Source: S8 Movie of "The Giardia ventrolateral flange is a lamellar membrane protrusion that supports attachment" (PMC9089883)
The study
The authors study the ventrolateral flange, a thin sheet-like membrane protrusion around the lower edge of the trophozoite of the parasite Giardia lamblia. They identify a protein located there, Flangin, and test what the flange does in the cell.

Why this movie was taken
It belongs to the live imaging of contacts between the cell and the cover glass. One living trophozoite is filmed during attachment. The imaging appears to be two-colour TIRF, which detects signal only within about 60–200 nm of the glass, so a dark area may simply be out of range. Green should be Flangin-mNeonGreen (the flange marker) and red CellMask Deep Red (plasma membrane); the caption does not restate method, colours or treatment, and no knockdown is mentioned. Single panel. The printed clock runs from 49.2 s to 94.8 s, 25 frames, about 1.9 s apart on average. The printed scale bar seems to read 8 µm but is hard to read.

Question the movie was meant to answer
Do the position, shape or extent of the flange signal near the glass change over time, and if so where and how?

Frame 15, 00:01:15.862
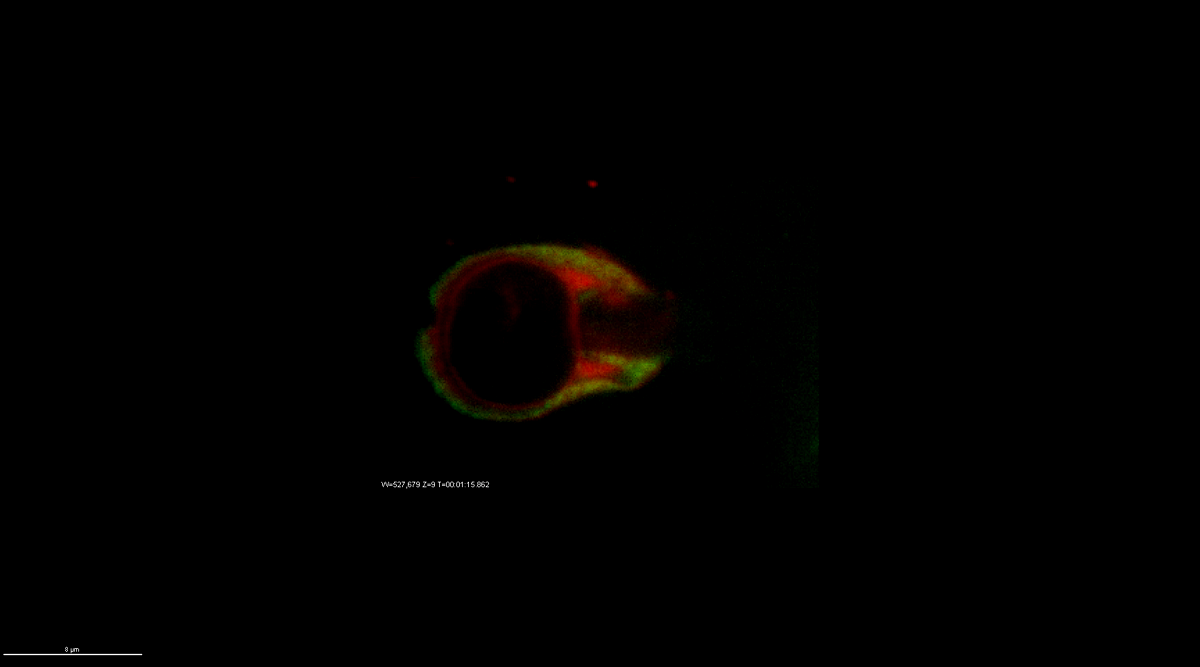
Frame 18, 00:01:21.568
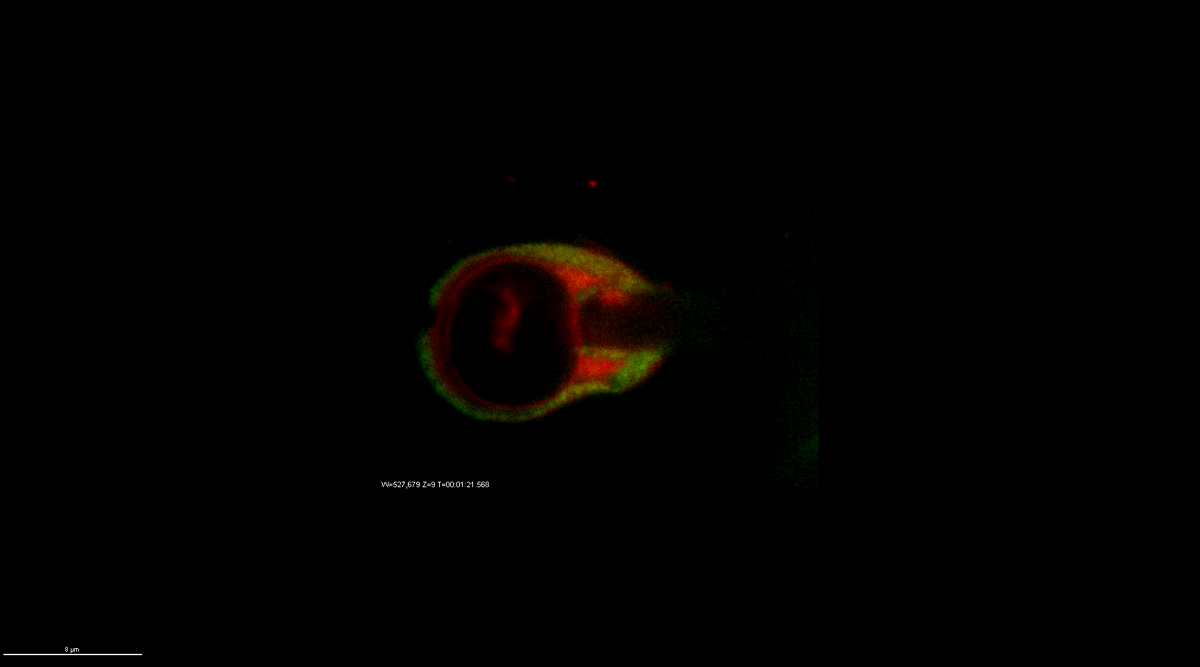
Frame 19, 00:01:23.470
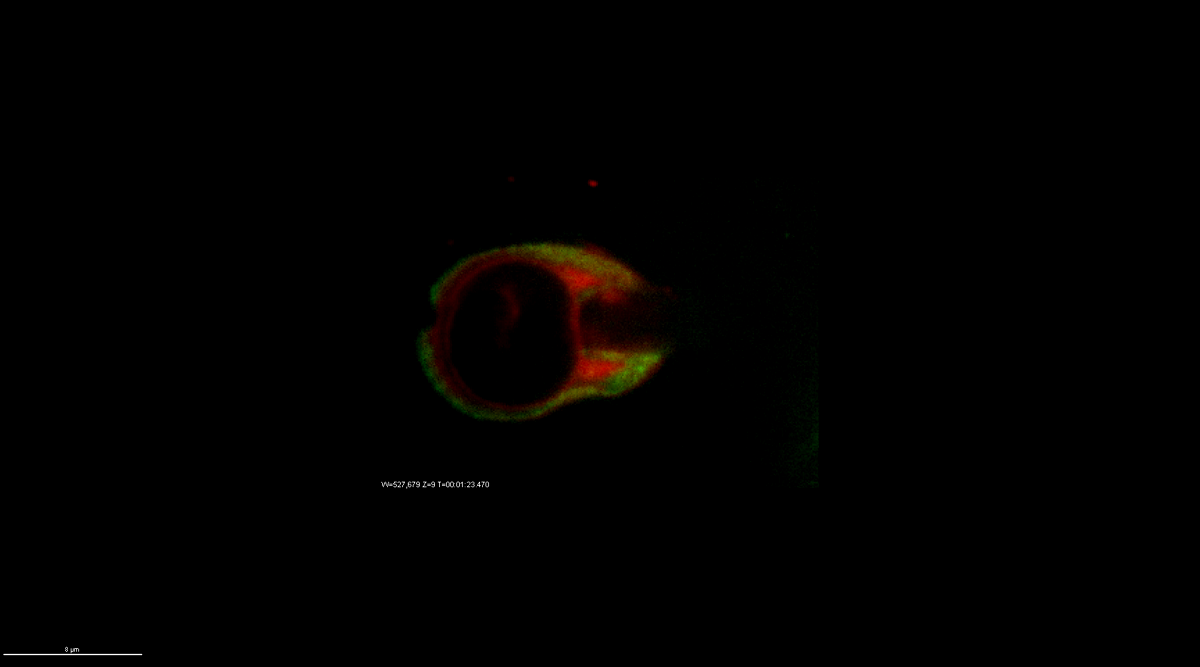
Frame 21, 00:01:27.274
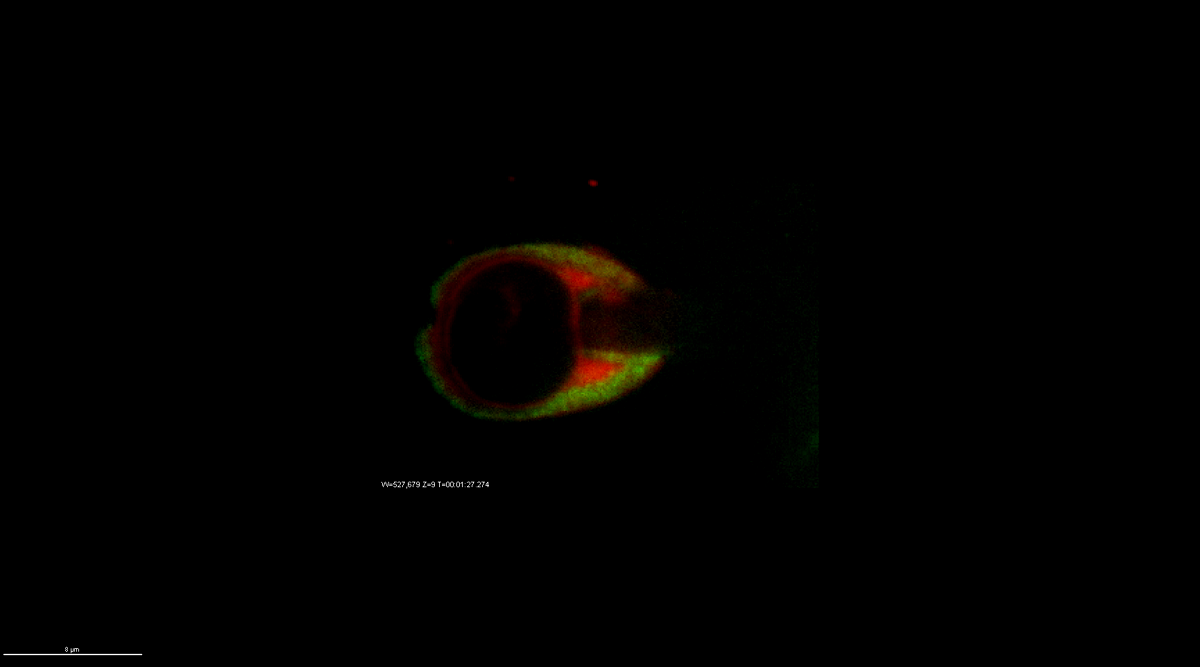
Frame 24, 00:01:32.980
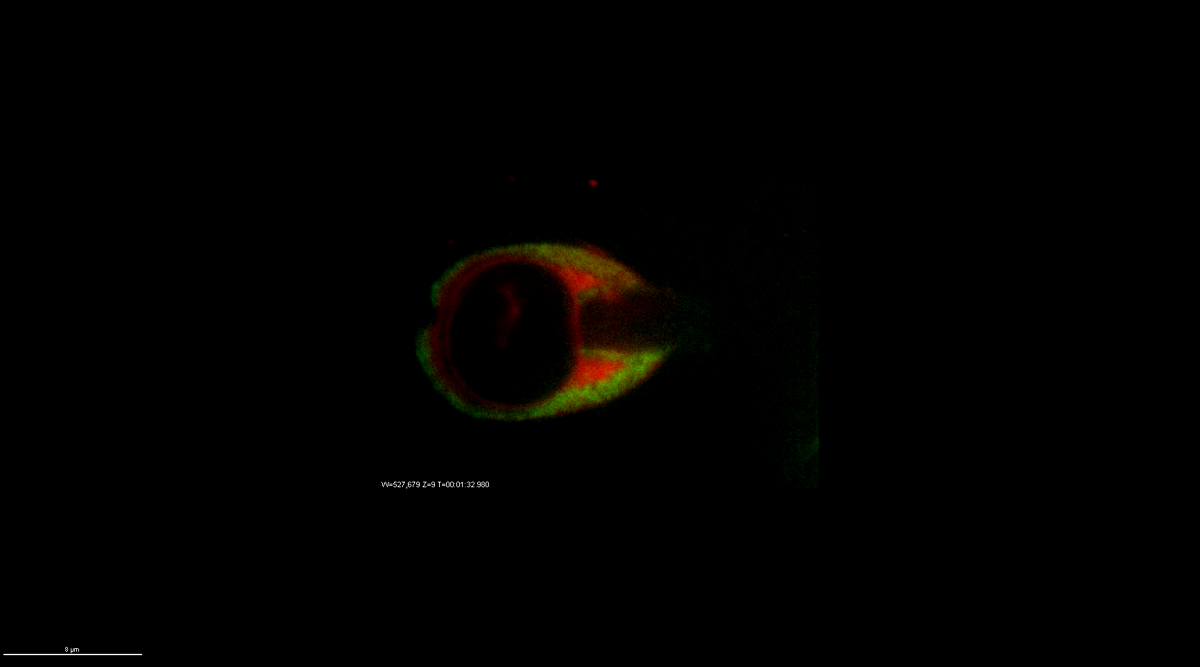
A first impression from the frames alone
The flange opens as a travelling boundary: fast at the tip, slow in the middle, then a sudden finish. Seen: the rear flange is a straight tapering strip at frame 13. Its tip is spread outward by frame 14, while the part beside the lateral shield keeps its old edge. The step between opened and unopened parts creeps toward the disc through frame 19. By frame 20 the rest has opened into one smooth convex sheet, which persists to frame 25, with a width similar to the opposite flank. Inference: this resembles a folded or raised sheet with two stable states (narrow and open) that peels or snaps open from one end. A lamella growing at its edge would more likely advance everywhere at once. The disc rim does not move, so the change happens without detachment. Lowering onto the glass and true extension are not separated by TIRF.

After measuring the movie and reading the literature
Giardia's skirt unfolds from the tail forward
In one attached Giardia cell, one rear side of the thin skirt around the cell opens onto the glass from the tail end forward, creeping for about ten seconds and then opening the rest within two seconds, while the suction disc hardly moves.

The flange is a thin skirt around the base of Giardia. In this TIRF movie one rear side of it starts as a narrow strip and ends as a broad sheet near the glass. The source paper already says that the flange unfolds here. What it does not describe, in the passages and figures read, is how the opening proceeds. Everything below is one event, on one of two flanks, in the only TIRF-filmed cell. No height imaging, reversal or second TIRF cell was available, so folding, two stable states and snapping remain untested.

Seen: for thirteen frames the edge is still, apart from small twitches of the tail tip. At frame 14 about 2 µm of edge at the tail end is displaced within one 1.9 s interval. From frames 14 to 19 the boundary moves disc-ward by 1.4 µm, about 0.15 µm/s. Between frames 19 and 20 the last 2.8 µm opens, and stays open. Three thresholds agree, the opposite flank shows no matching step, and the disc moves under one pixel. A spot dim in membrane dye, and by eye in Flangin, moves about 1.5 µm with the boundary and is gone at frame 20. Its contrast is modest. A crease lifted off the glass would explain it.

Inferred: the sheet was probably there beforehand. Raw flank Flangin signal rose 57% in one interval, whereas FRAP in other cells shows almost no exchange over minutes. The narrow strip was not brighter than the opened sheet, and total signal about doubled. This favours a raised or upturned sheet over one folded flat on the glass.

Against a simple unfolding: the lateral shield on the same side also brightened at frame 20, so lowering of the flank contributes, and a progressive tilt from the tail could mimic part of the front. The red/green ratio, a possible height cue, falls at mid-flank but not at the tip.

Cause is untested. The tail flexed slightly at frame 13, but an equal flex at frames 6-7 opened nothing. The bare area flashed at frame 18 and had returned before the flip. In S3, another single cell, a left rear flange gap closes and a right one appears within one sampling interval; this is switching, not a travelling front.

The nearest known paper is the source itself; earlier TIRF work describes the flange as flat on the substrate. Searches found no account of direction or speed. What is new is a measured sequence within an already reported event. Fast volumetric imaging of many attaching cells would test it.

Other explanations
1. Rear flank tilting or lowering with the lateral shield (about 25% as main cause; probably contributes). For: low-side shield red steps 141.5 to 174.5 at f20 and stays, the other side does not step. Against: uniform lowering predicts a flank-wide fade-in, not a new outer edge beside an unchanged one with a moving dim pocket. A progressive tilt from the tail could mimic part of the front and is not excluded.

2. Lamellar growth (under 5%). Against: about 0.5 µm of edge advance in under 2 s with stable Flangin in FRAP.

3. Tail flexion or flagellar flow as trigger (untested; about 35%; compatible with the best explanation). For: the tail edge shifts 2-3 px the same way on both flanks at f6-7 and again at f13, before f14; S3 gaps swap sides together. Against: the f6-7 flex produced no opening.

4. Global pull-down as trigger of the final step (untested). For: bare-area red flashes at f18 (15 to 28), two frames before the flip. Against: 15.6 by f19; part may be illumination (fixed dot 27.1 to 28.9).

5. Drift, illumination or splice (under 2%): not supported by the fixed disc, dot and opposite flank.

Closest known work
Nearest: PMC9089883 (opened, the source): same movie, same unfolding. What is left as new is only the order and timing: tail-first boundary, slow phase, final step within one interval, and the moving dim pocket.

PMC3150270 (opened): TIRF attachment stages with a membrane dye; anterior flange first, then lateral crest, lateral shield, bare area; flange said to remain flat on the substrate. No unfolding or front in the passages read.

PMC9240675 (one passage opened): theory of peeling fronts in adhering membranes; physical analogue only, no Giardia.

PMC8986099 and PMC3243723 (not opened; titles/openings only): disc and attachment papers.

Searches in checks returned no other live flange-unfolding report. Older flange papers outside open PMC could not be checked.

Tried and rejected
Fold tucked flat under the cell: not favoured, since green more than doubles, but different layer heights prevent a strict exclusion. Red/green ratio as a height gauge: inconsistent between mid-flank and tip and confounded by display gains, spectra and body membrane. Half-max edges: the red version at x=620 is dominated by the bright lateral shield and is unusable (it jumps inward at f16-18); the green version at x=560-600 agrees with the fixed threshold. Green automatic pocket search missed the pocket. First crops missed the rear flank and were redone. Frame-18 brightening as cause of the flip: not established. S1 and S2 have no suitable optics or timing.

